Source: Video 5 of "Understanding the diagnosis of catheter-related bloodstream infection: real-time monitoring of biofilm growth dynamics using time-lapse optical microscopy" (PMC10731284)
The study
The authors grow biofilms of five microbes that often cause catheter infections (one yeast, four bacteria) on small silicon disks pretreated with poly-L-lysine, film them live for up to 17 h, and measure biofilm thickness and the time at which cells leave the biofilm.

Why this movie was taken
It is the Escherichia coli example (ATCC 25922 in the methods), grown in LB broth at 37°C. Cells were first shaken with the disk for 1 h to let them attach, then filmed. Single-panel grey optical microscopy, 63x glycerol objective; no fluorescent marker is described. Bacteria were recorded at 1 frame per minute, but the frame spacing and start time of this clip are not stated. Scale bar 15 µm. The red arrow was added by the authors.

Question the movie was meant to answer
How do E. coli cells at the biofilm and in the surrounding medium behave over time, and does the biofilm change, where and in what way?

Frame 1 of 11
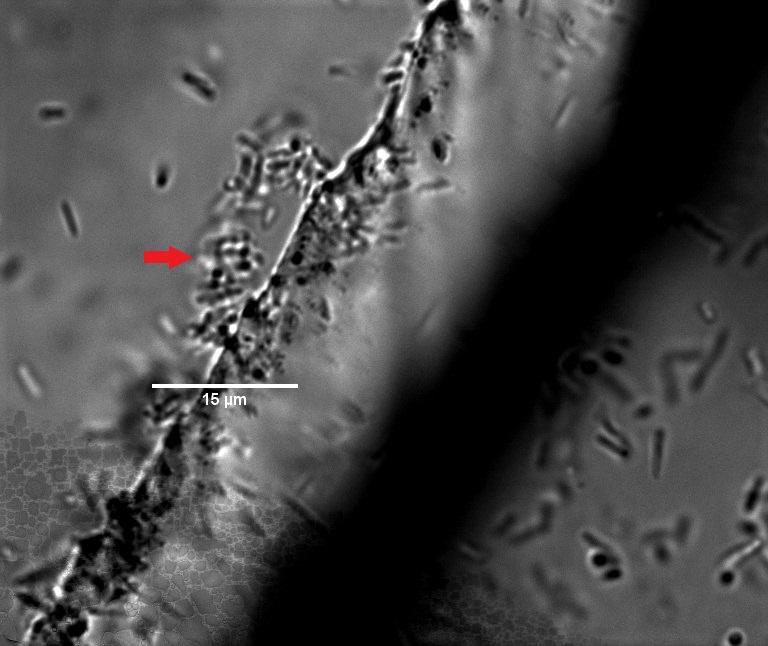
Escherichia coli is starting a biofilm on the edge of a silicon disk while other cells of the same culture remain free in the surrounding LB. The disk carries poly-L-lysine, whose positive charge holds the negatively charged bacterial envelope, so an hour of shaking is enough to load it with founder cells. In E. coli generally, flagella bring cells to a surface, fimbriae and curli tighten the hold, and secreted matrix binds the dividing cells together. Cells can also leave and return to the medium. The movie probes that balance: whether the attached community grows, rearranges or sheds cells in rich medium at 37°C.

At this moment the colonisation is patchy. At the arrow, rods crowd into a loose cluster that reaches roughly 7–9 µm out from the edge, several cell widths deep, while neighbouring stretches are nearly bare. Cells there appear as both rods and dots, probably because some are seen end-on, so they are not packed in one orientation. Separate rods about 2–4 µm long lie in the medium on both sides, some apparently paired or elongated, consistent with growth. One frame cannot show which are swimming. Matrix is unlabelled, and the fine polygonal mesh near the lower disk edge is probably an image-processing artefact, not cells.

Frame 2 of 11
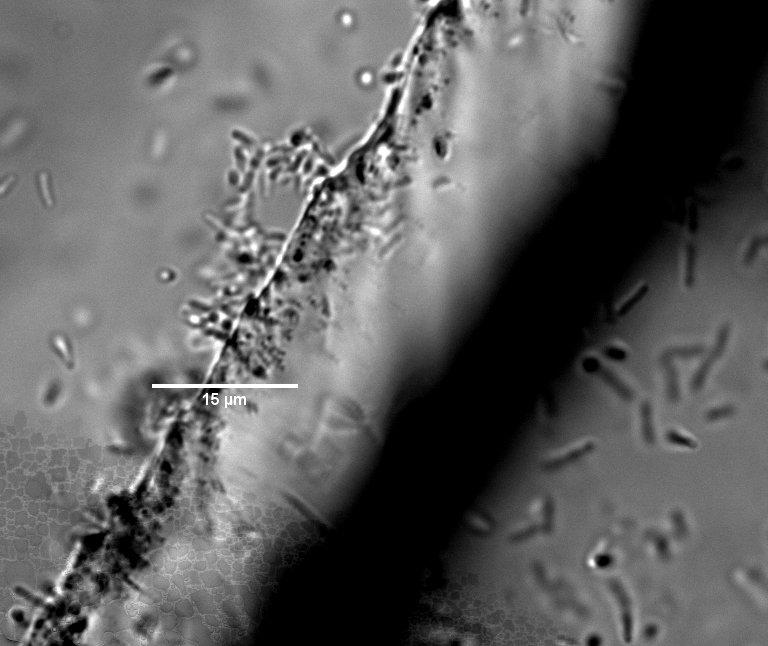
The attached cluster is holding on to the disk but rearranging, while the free population around it turns over. At the site the arrow marked, the compact group of rods and dots has lost its earlier arrangement and sits slightly closer to the edge, where some of its cells now meet the disk. The rods above it still form an arch over a cell-poor gap, so cell-to-cell contacts, probably fimbriae, curli or matrix, seem to bridge cells that do not touch the disk. Swaying, cell turning or the loss of a few cells could each explain the change; net growth is not evident. The dark specks just inside the edge keep the same pattern, but that could be texture of the disk itself, so they cannot show how firmly a first layer of cells is held.

In the medium, nearly all rods on the cluster side are in new places, by swimming or drift. Beyond the disk, a bent group and two dark, rounded cells stay put while neighbours come and go, so some of those cells are probably stuck to another surface rather than planktonic.

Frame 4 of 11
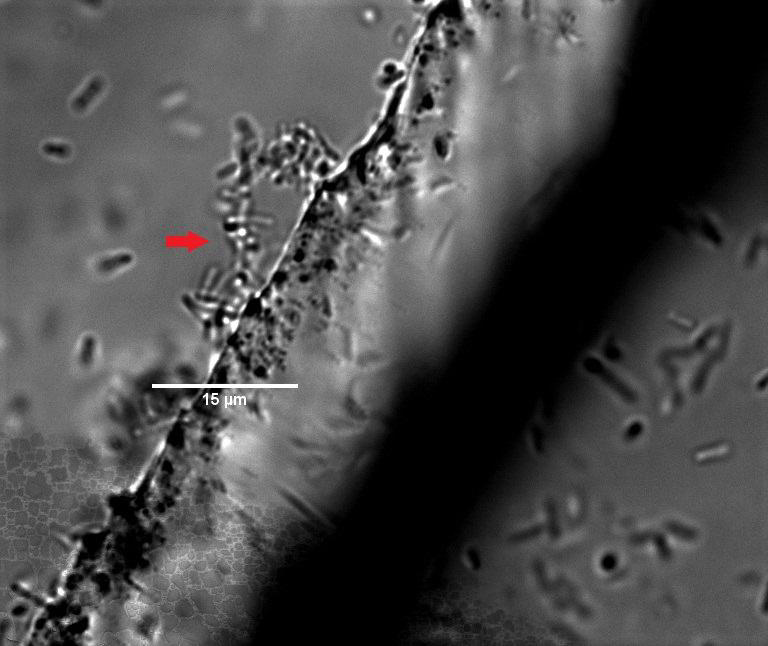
The biofilm is loosening in its middle while its attached ends hold. The clump below the arch was still several cells deep and in contact with the edge one frame earlier; by now it has thinned at the arrow to a strand of one or two cells, and the cell-poor gap has opened down toward the lower tuft. The strand joins the upper arch to that tuft, where rods now splay outward. Cell-to-cell adhesion, probably by fimbriae, curli or matrix, thus still spans cells not touching the disk. Cells may have detached, or been pulled into line or out of focus; no departure is caught. A blurred cell mass farther down the edge looks about a fifth larger, so loss is not uniform.

Free rods have been replaced again, some pinched at mid-cell as if dividing. They are no more numerous than at the start, so there is no sign yet of a large release or of fast population growth. The bent group beyond the disk remains, supporting its attachment to another surface.

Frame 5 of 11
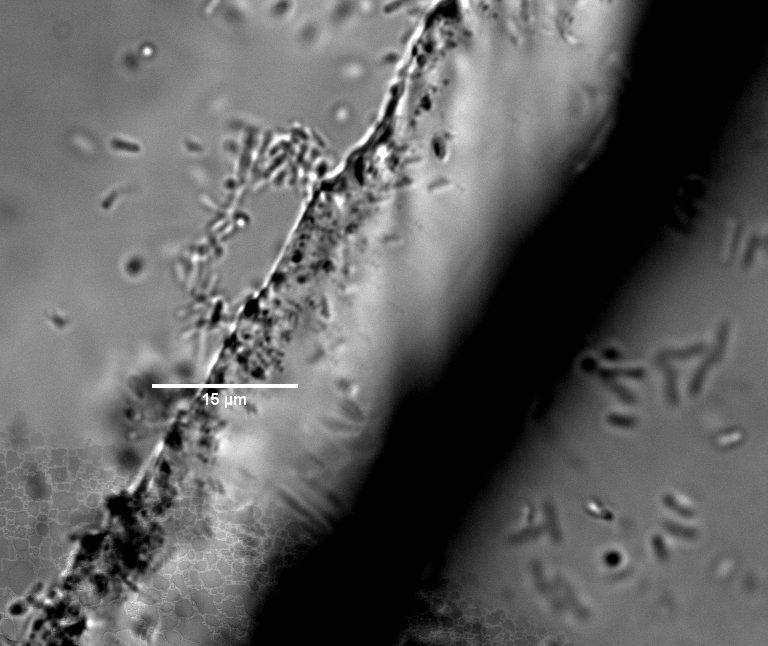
The loose part of the biofilm is behaving as a flexible tether. The strand between the upper arch and lower tuft has swung outward, its lower half now roughly 4–5 µm farther from the disk, yet both ends still join the attached cells. Such bending without a break suggests that the cells are linked by something compliant, probably curli, fimbriae or matrix, and moved by fluid flow or by flagella. The lower strand is also two or three cells wide again, so the earlier thinning was at least partly rearrangement or focus rather than lasting cell loss. Growth cannot be separated from regrouping or newly caught cells.

The blurred mass farther down the edge persists. Beyond the disk, the bent group and a round, dark cell hold position, supporting attachment there. The long rod near the bent group also keeps its place, and a second rod now lies against it. That second rod is most likely an arrival, because the first has not been cut to half its length. A short rod of about 2.7 µm has appeared just below it, from settling or from a nearby cell tipping over. Free cells on the biofilm side have turned over again.

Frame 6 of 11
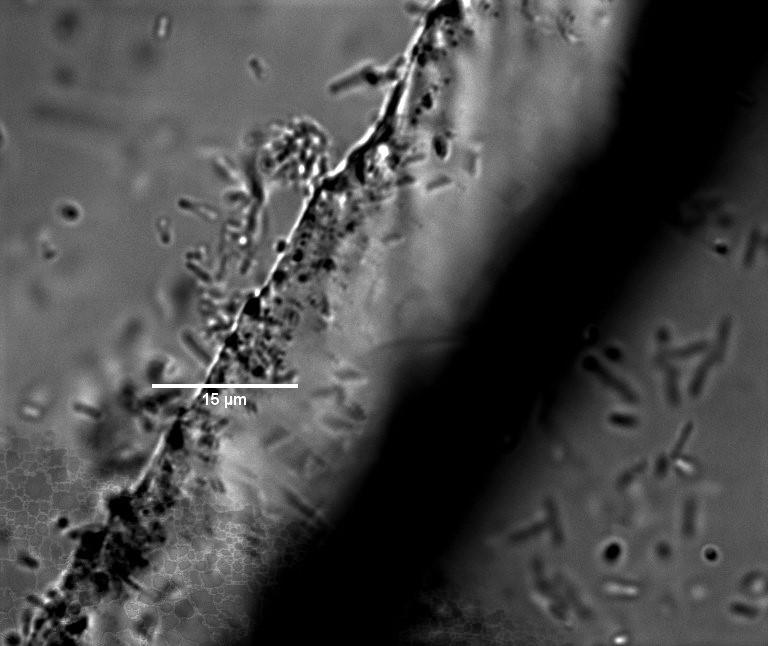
The biofilm's loose part is drawing into clumps, and cells are accumulating at several places along the edge. The upper arch has become a compact, rounded knot about 7 µm across, with many cells seen as dots, probably rods turned end-on. The strand hanging from it has swung partly back toward the disk, narrowing the gap, but its rods now splay and its link to the lower tuft is less clear. Flexible cell-to-cell contacts, probably fimbriae, curli or matrix, could allow this recoil.

Farther down the edge, distinct rods now surround the blurred mass, and others project from the edge above the knot. More rods also show over the disk face. Recruitment, growth and cells moving into focus are all possible.

Beyond the disk, the bent group persists and more rods gather nearby. The rod that had lain against the long one is gone and the long one is unchanged, so that contact was brief. The short rod below it has stayed in the same place, at the same length, so it is probably held on a surface there.

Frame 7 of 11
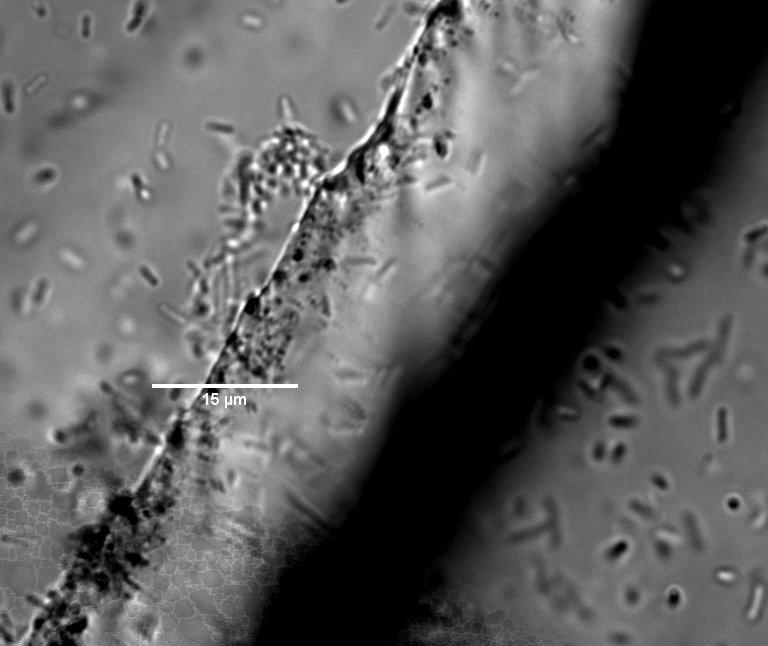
The culture's free population on the biofilm side has grown denser: rods in the medium there have increased about one and a half times, while those beyond the disk are about as numerous as before. Many are short, about 2–3 µm, and a few lie end to end, so growth and division in rich LB may contribute. An increase on one side only, however, fits arrivals in the focal plane or cells shed locally at least as well. No departure is caught, and the attached clumps have not shrunk to match.

The biofilm keeps rearranging. The knot has broadened to about 10 µm by merging with the top of the strand, and single rods now touch its rim, either newly caught or passing. Below it, the strand is sparser, with some rods lined up along the edge, so cells were probably redistributed as well as added. The blurred mass farther down has spread and now resolves partly into rods reaching outward, confirming that it contains cells, though focus may explain its sharper form. The bent group beyond the disk still holds, with no visible growth.

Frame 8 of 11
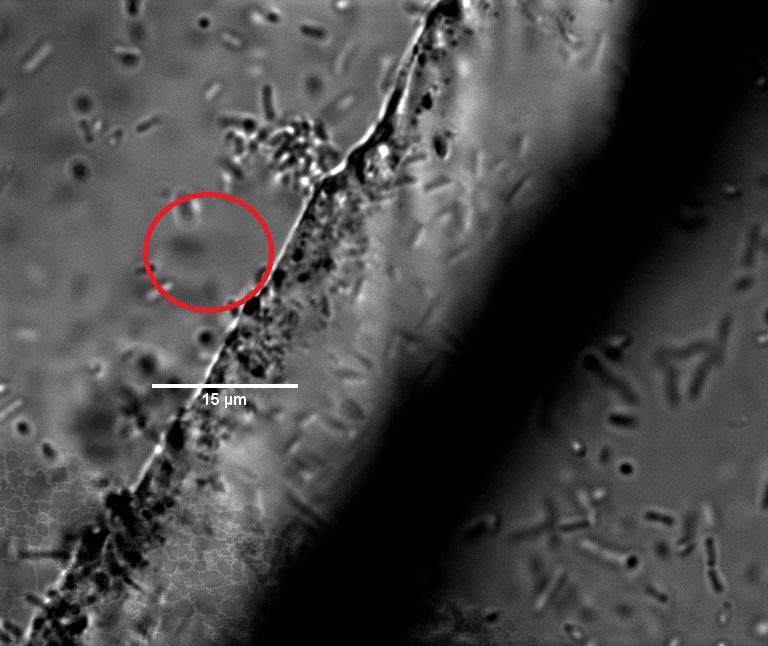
The biofilm has lost its tether: the roughly 15 µm strand below the knot and the lower tuft that anchored it are gone, leaving the edge inside the authors' circle nearly bare. Because a whole linked section vanished while the knot stayed, sloughing at weak cell-to-cell contacts is likely. The strand had already been thinning and splaying, and flow, flagella or growth could have strained it. Active dispersal is also possible; in E. coli generally, lowering free cyclic-di-GMP raises motility and reduces adhesins and aggregation (PMC3214192). Departure itself fell between frames, and a faint blur and a few rods remain in the circle, so some cells may have moved out of focus.

The knot still grips the edge but is looser, with rods splaying outward. The mass farther down remains, though more blurred, so the loss is local. Free rods on the biofilm side have risen by about another third and may include released cells. Their increase had already begun while the tether was in place, so its loss cannot be the only source. Beyond the disk, the bent group holds, more rods gather below it, and one end-to-end pair looks newly divided.

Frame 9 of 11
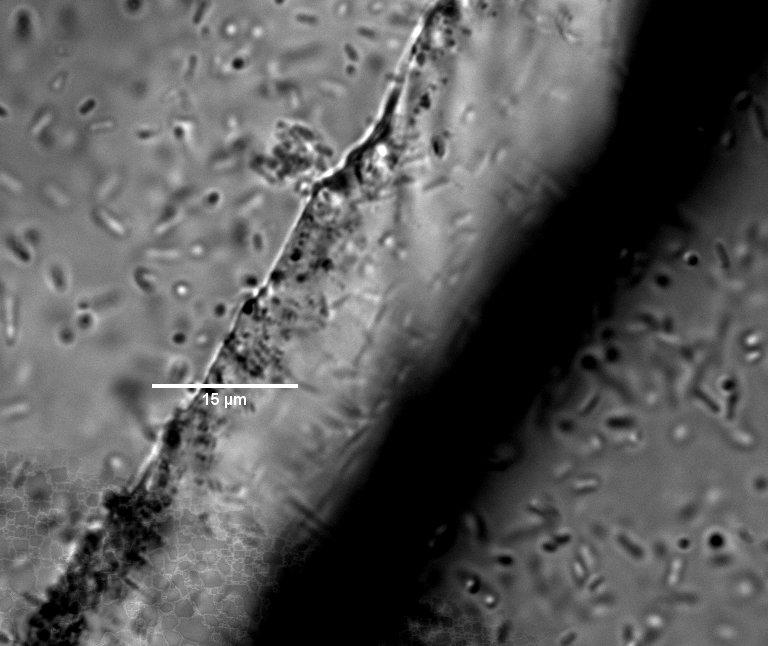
The biofilm is still losing its outer cells while the planktonic population grows denser. The knot has shrunk from about 12 to 8 µm across: its splayed outer rods are gone, leaving a compact core on the edge. The mass farther down has faded to a faint plume, so loss is no longer confined to the tether site, though cells out of focus could be missed. The stretch where the tether hung remains nearly bare apart from a few cells at the edge, which favours real detachment over a brief focus change.

Free rods, mostly 2–3 µm long, are now more numerous on both sides of the disk, by roughly a third to a quarter. Released cells may contribute, but the attached groups look too small to supply them all, so division in rich LB and arrivals from other planes are probably important. Faster-moving or denser swimmers could also strip weakly held cells.

Beyond the disk, the bent group is still in place, faint behind a crowd of passing rods, and the long rod and the short rod beside it also hold. The short rod is still 2.7–2.9 µm long, so these stuck cells have shown no clear growth while the free population multiplied around them.

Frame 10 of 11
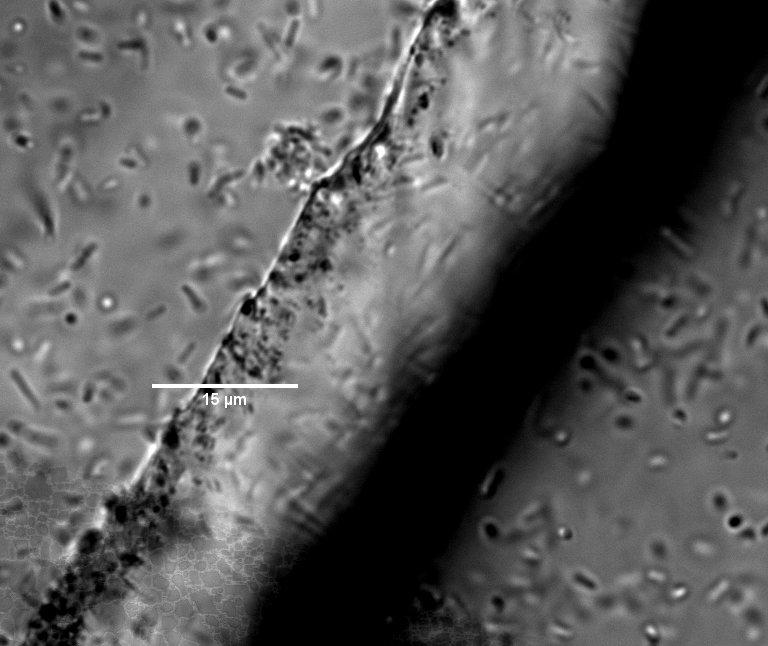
The biofilm has kept its main remaining foothold over this interval, while the rest of the visible edge has become almost bare. The knot keeps its place and nearly its size, about 7–8 µm across, so its core is held more firmly than the tether or splayed outer rods were, probably by denser cell-to-cell contacts through fimbriae, curli or matrix. A short chain of rods now trails about 5 µm from its outer side; these could be newly caught cells, daughters still in contact or cells peeling away.

Farther down, the faint plume is gone, consistent with continued detachment, although the dark specks along the lower edge have also changed appearance, so a focus shift may contribute. The open stretch where the tether hung shows no regrowth despite dense free rods, so encounters there rarely become lasting attachment. The free population has stopped rising for now. More rods are visible over the disk face, passing or settling.

Beyond the disk, the bent group, the long rod and the two dark, rounded cells all keep their positions, so attachment there is long-lived. The short rod that settled earlier now looks rounder, about 1.8 µm, either tipped on end or divided with one daughter gone.

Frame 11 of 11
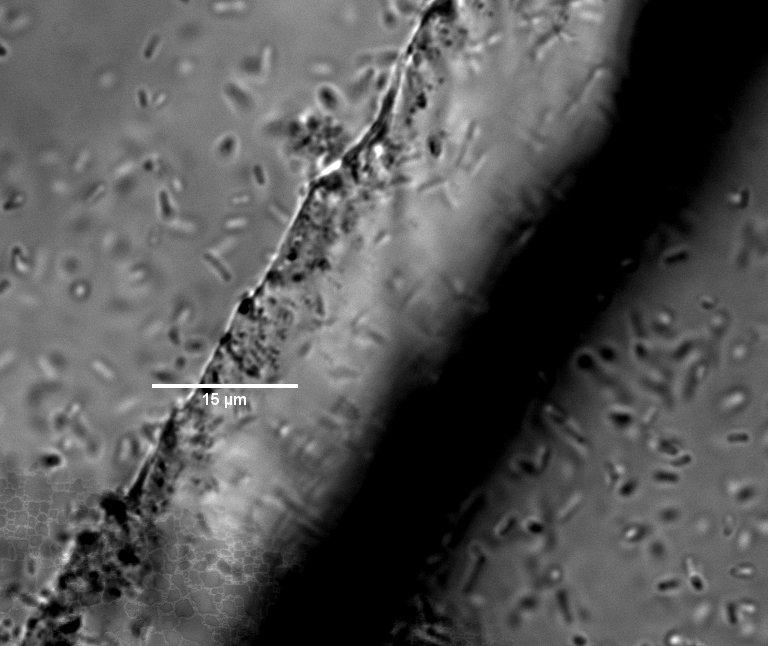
The biofilm ends the clip as a small remnant still wearing down, while its surroundings stay crowded with free cells. The knot has lost its trailing chain, so those rods were loosely held or only passing. Its core is now about 7 by 5 µm, flatter against the edge, and sits 2–3 µm farther up, having lost its lower side. Cells there probably detached or pivoted around the remaining contacts; the lower edge has changed in sharpness, so focus may hide some.

The stretch where the tether hung stays bare despite abundant free rods, which are now slightly fewer on this side than in the previous frame. Beyond the disk, the two dark, rounded cells and the long rod hold position, and arms of the bent group still show between passing cells. More short rods lie around them. The long rod is no longer than before, so those stuck cells are probably not the source; arrivals, or division of free cells, are likelier.

Overall, the clip shows local rearrangement followed by loss of biofilm, with the planktonic population gaining. Active dispersal and mechanical sloughing cannot be separated here.

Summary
*Escherichia coli* lives here as two exchanging populations: cells bound to the poly-L-lysine-coated disk and free cells in LB. Binding probably starts with surface charge and is reinforced by fimbriae, curli or matrix, none of which is labelled. Growth, swimming and flow can add cells or pull them away. The clip's real times are unknown, so I use frame numbers.

In frame 1, clusters reached about 7–9 µm from the edge. Between frames 3 and 4 one thinned into a strand of cells joined to the edge at both ends; it swung outward in frame 5 and partly back in frame 6, while its upper end gathered into a knot. Free cells on the biofilm side were more than twice as dense in frame 7 as in frames 1–4, and about four to five times as dense by frames 9–10. Between frames 7 and 8 the strand and its lower anchor disappeared. The knot lost outer cells by frame 9, and the mass farther down was gone by frame 10. Frame 11 shows a remnant of about 7 by 5 µm amid dense free rods.

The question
The movie answers this partly. The biofilm clearly changes: it rearranges in frames 1–7, then loses cells in frames 8–11, first at the strand below the knot, then at the knot's rim and the lower mass. The bared edge is not visibly recolonised. Free cells turn over between frames. They become denser from frame 7 on the biofilm side, level off by frame 10 and dip in frame 11; beyond the disk the rise is smaller and comes mainly after frame 7. Why cells leave stays open: sloughing, active dispersal and flow would look alike, and no departure is caught. Focus shifts may exaggerate some losses. Division, release and arrivals cannot be separated as sources of free cells, and without time stamps no rates follow.

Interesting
1. Cells that do not touch the disk formed a bending bridge (frames 4–7). This could mean elastic links between cells, with weak points where the biofilm later failed. I am confident of the bending, not of the links. Films of curli, fimbriae or cellulose mutants under controlled flow would test it.

2. Rods stuck beyond the disk did not visibly grow. A bent group and a long rod kept their shape from early frames to the end, and a rod that appeared in frame 5 stayed at 2.7–2.9 µm through frame 9. *E. coli* in LB typically doubles in about 20 minutes (PMC9045171). If the free population rose by division, the stuck rods therefore appear arrested or dead; if they are healthy, the clip is short and the free cells are mostly arrivals. I am fairly sure of the constant shape, less of the cause, since the rods are blurred. Time stamps and a viability dye would decide.

3. Free cells were already becoming denser beside the biofilm in frame 7, before the strand vanished. Release of the strand therefore cannot explain the start of the rise, and crowding by swimmers might instead have helped strain the strand. I am moderately sure of the order, since only one focal plane is seen. Repeating the film with a non-motile mutant, with counts through depth, would test it.

